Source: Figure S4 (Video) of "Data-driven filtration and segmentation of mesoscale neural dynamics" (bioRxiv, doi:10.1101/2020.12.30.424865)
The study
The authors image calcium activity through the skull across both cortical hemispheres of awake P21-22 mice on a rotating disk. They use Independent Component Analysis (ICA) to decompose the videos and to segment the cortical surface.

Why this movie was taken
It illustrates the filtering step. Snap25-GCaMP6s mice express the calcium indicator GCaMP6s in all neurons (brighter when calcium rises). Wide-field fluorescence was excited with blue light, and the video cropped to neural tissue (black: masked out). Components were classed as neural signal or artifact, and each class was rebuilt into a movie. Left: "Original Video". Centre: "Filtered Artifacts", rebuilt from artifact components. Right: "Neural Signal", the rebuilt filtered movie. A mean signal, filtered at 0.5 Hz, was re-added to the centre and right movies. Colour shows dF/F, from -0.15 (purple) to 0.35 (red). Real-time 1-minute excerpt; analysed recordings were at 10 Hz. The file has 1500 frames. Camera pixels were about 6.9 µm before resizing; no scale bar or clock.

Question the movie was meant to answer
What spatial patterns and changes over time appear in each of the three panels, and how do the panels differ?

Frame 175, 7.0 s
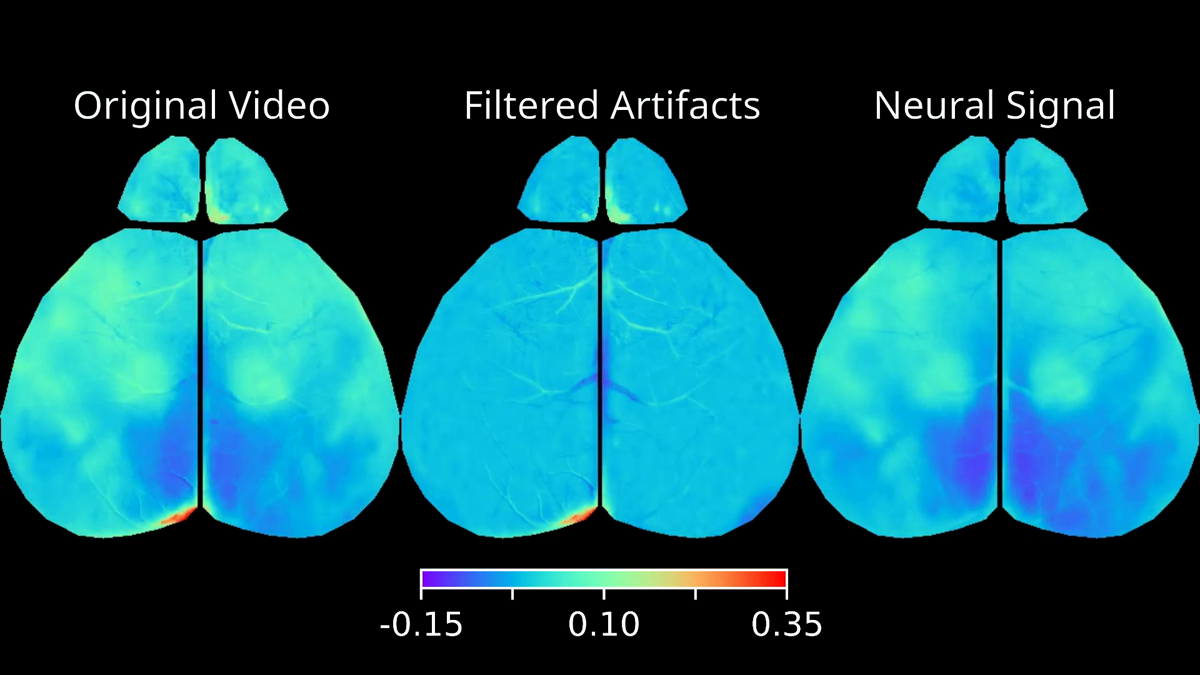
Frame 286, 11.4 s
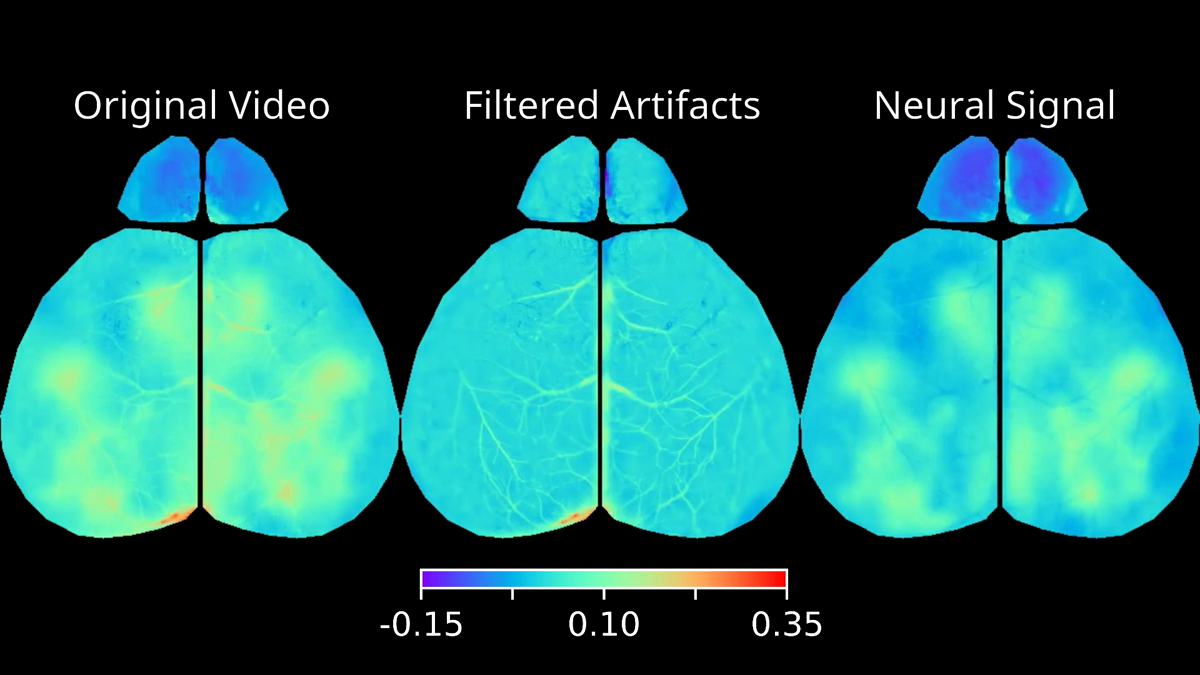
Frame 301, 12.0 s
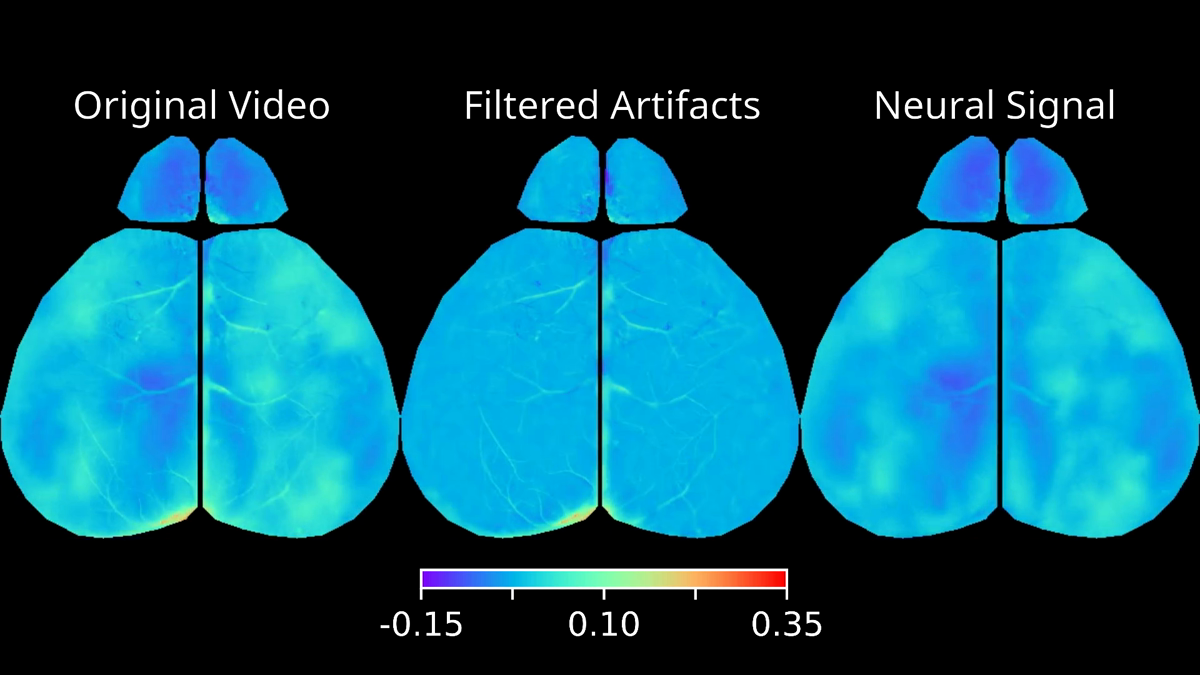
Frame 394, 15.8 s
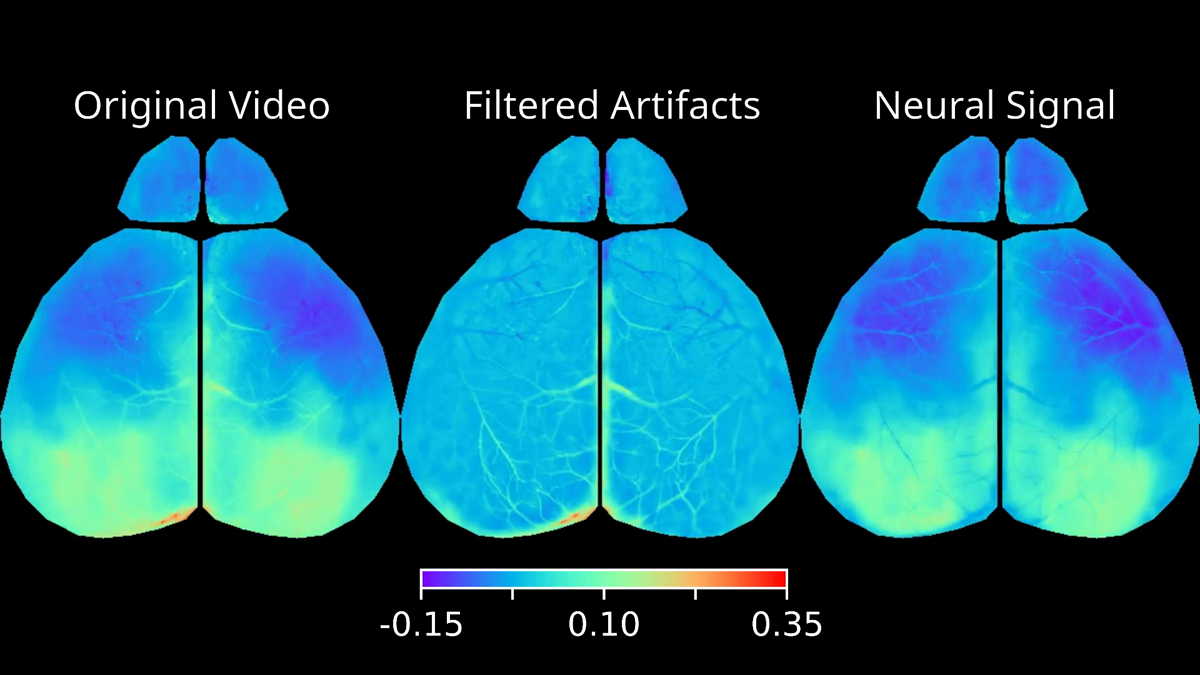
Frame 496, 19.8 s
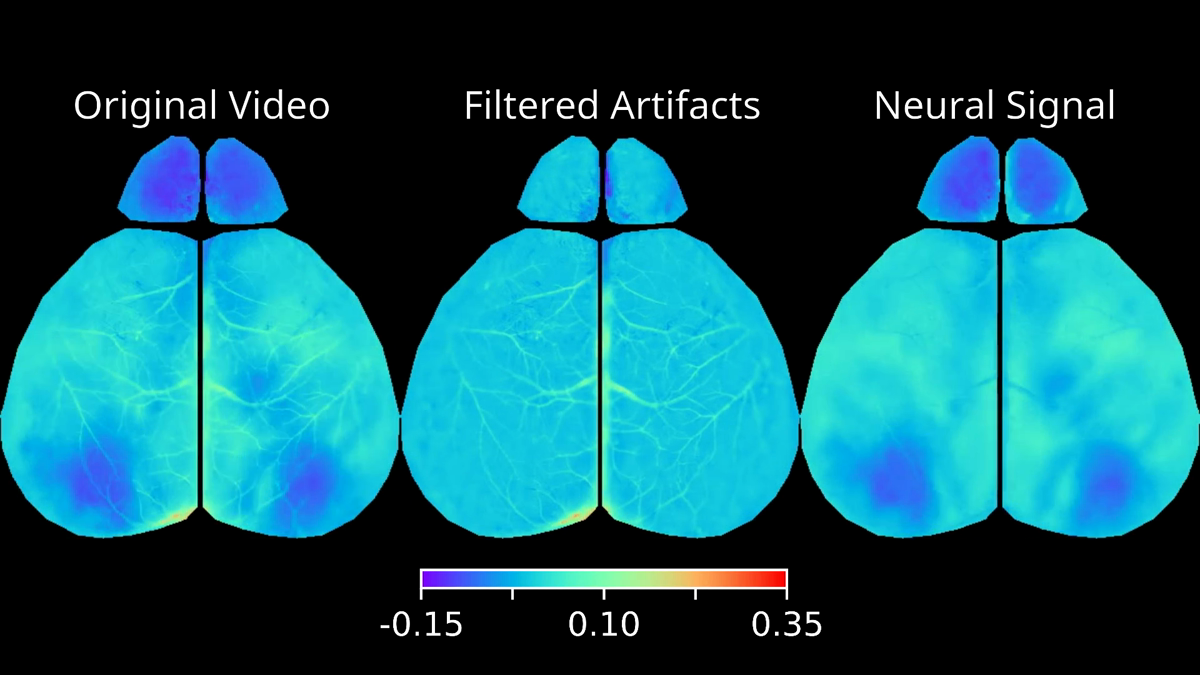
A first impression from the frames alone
Each post-bout trough resembles a negative copy of the bout's activation map. Seen: parietal and visual cores are highest at 5.1 s, and much the same four territories are the deepest parts of the trough at 8.5 s. After the second bout, the cores of 36.0-37.7 s become four deep troughs at 42.8 s, again paired parietal and visual. The neural panel retains part of this inverse pattern. Established: blood volume lags activity and absorbs fluorescence, and activity can also leave local suppression. Inference: delayed absorption or post-bout suppression could be stored at the sites that were most active, so some regional lows in the neural panel might be non-neural. The notes mention delayed absorption but not this map-level match. Against it: similar parietal-visual lows appear at 51.4 s without an immediately preceding large bout, so the areas could simply covary as one network.

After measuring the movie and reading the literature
Cortex dips after bouts, but not a copy
After each of two large bursts of cortical brightness in one mouse the burst areas fall below baseline, most in visual cortex, but the pattern of the fall is mainly a back-low, front-high arrangement also seen in two quieter moments, and two bursts are too few to tell whether the active sites leave a negative imprint.

What cannot be tested comes first. The movie has no blood-volume channel, no electrical recording and no behaviour trace, and only two bouts, whose maps are nearly alike (r 0.91). The cause of the dips is therefore untested.

Two brightening episodes fill medial-parietal patches (probably somatosensory core by the paper's own map) and visual cortex on both sides. Each is followed by a dim period, in 2 of 2 cases. Visual cores fall from about 0.3 to -0.09, parietal cores from 0.30-0.35 to about -0.05, and the rest of cortex to about -0.03. In the original panel these lows are deeper than all 69 quiet windows. With the spatial mean removed, bout and trough maps correlate at -0.52 to -0.54, at or just past the quiet extreme. To that extent the first reader is right.

A negative copy is more than this shows. Fewer than half of the brightest pixels become the darkest, and after the first bout the parietal cores are near zero in the neural panel. There, lows as deep occur in 6 and 1 of 69 quiet visual windows and in 25 and 7 of 69 parietal ones. Quiet modes account for 63% of either trough, the bout map alone for 27-29%. With the tested window left out, the bout map adds no more than in 42% and 16% of quiet windows, and the second bout's weight is borderline at 7%. Details that distinguish the bouts, or left from right, are not inherited, but those tests are weak.

The same posterior-low pattern, at equal strength, occurs in two quiet episodes (about 18 and 50 s). It is therefore available without a large bout, but it is not frequent.

The neural panel is no second witness: apart from the slow global mean, its regional map is nearly the original (r 0.984). The caution that regional lows there may be partly vascular stands as a possibility.

I favour a global low plus a recurrent posterior-low state (about 50%) over neural suppression (25%), local delayed absorption (20%) and baseline effects (5%). The nearest paper opened shows depolarisation followed by hyperpolarisation in V1 with running; haemodynamic contamination is well documented. The preprint plots a low after a plateau in one somatosensory domain and reports slow haemodynamics in GFP controls, but no figure compares a bout with its trough. What is new is only that comparison, at n = 2, and it is inconclusive.

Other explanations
1. Delayed haemoglobin absorption at previously active sites (about 20% as the main cause of the regional pattern; more plausible for the global low).
For: original lows deeper than 69 of 69 quiet windows; no haemodynamic reference; authors report slow haemodynamics in GFP controls and high-pass only the global mean; regional lows pass the filter; some vessel groups are dim at about 38-42 s.
Against: no bout-specific or left-right inheritance detected, though those tests are weak; parietal cores, strongest in bout 2, are not the deepest lows.

2. Neural post-bout suppression (about 25%).
For: VSFP imaging shows V1 and auditory cortex depolarising and then hyperpolarising with running, with area-uniform haemodynamics; Fig. 4a shows a long low after a plateau in one somatosensory-core domain.
Against: neural-panel lows of equal depth without a large bout (6 and 1 of 69 visual; 25 and 7 of 69 parietal); that VSFP effect is timed from running onset.

3. Baseline or display artefact (about 5%). The mean baseline includes the bouts, but re-referencing to non-bout frames leaves r about -0.5. Clipping affects peaks, not troughs. Neural-panel lows are relative because the slow mean is removed.

4. One covarying network, the first reader's rival: close to the best explanation, but parietal (+0.04) and right visual (-0.027) diverge at 6.8-7.3 s.

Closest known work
Nearest: PMC5883328 (opened). Widefield voltage imaging: V1 and auditory cortex depolarise and then hyperpolarise with running; haemodynamic signals separated and area-uniform. Differs: voltage, timed from running onset, no map inversion in the part read.

PMC10174627 (opened, passages): published version of this work. GFP and wild-type controls, slow haemodynamics in the global mean, some control components driven by local haemodynamics; V1, retrosplenial and somatosensory core rise in correlation with locomotion. No post-bout map found.

PMC10120783 (opened, passages): GCaMP6f on a disk treadmill; activity falls below rest on stopping and after it in motorised walking, but in lateral M1 and medial M2, and not in spontaneous walking.

PMC12119086 (opened, passages): haemodynamic GFP signals, region-dependent and related to locomotion.

Not opened: PMC7713412 (blood flow lags running by 0.8-1.6 s) and PMC12604857 (post-stimulus blood-volume undershoot). Ma 2016 and Valley 2020, cited by the source, were not found.

Left as new: only the map-level comparison itself, at n = 2, with an unclear result.

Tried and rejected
- One-minute mean as baseline gave r to -0.77; inflated because the bouts are in it.
- Vessel contrast as a blood-volume proxy: follows the bouts and mixes motion, width and absorption.
- Dips after small quiet visual peaks: four to six usable events, after not lower than before (neural -0.005 versus -0.017; original -0.007 versus -0.029); too few.
- Mode removal without leave-out: favours a residual for bout 2; leave-out preferred because null windows otherwise help fit their own modes.
- My first draft called the trough depth 'not special' and the state 'common'. A check corrected both: 0 of 69 quiet windows are as deep in the original panel, and the state recurs in only two quiet episodes.
- Windows overlap, so fractions are descriptive, not p values.

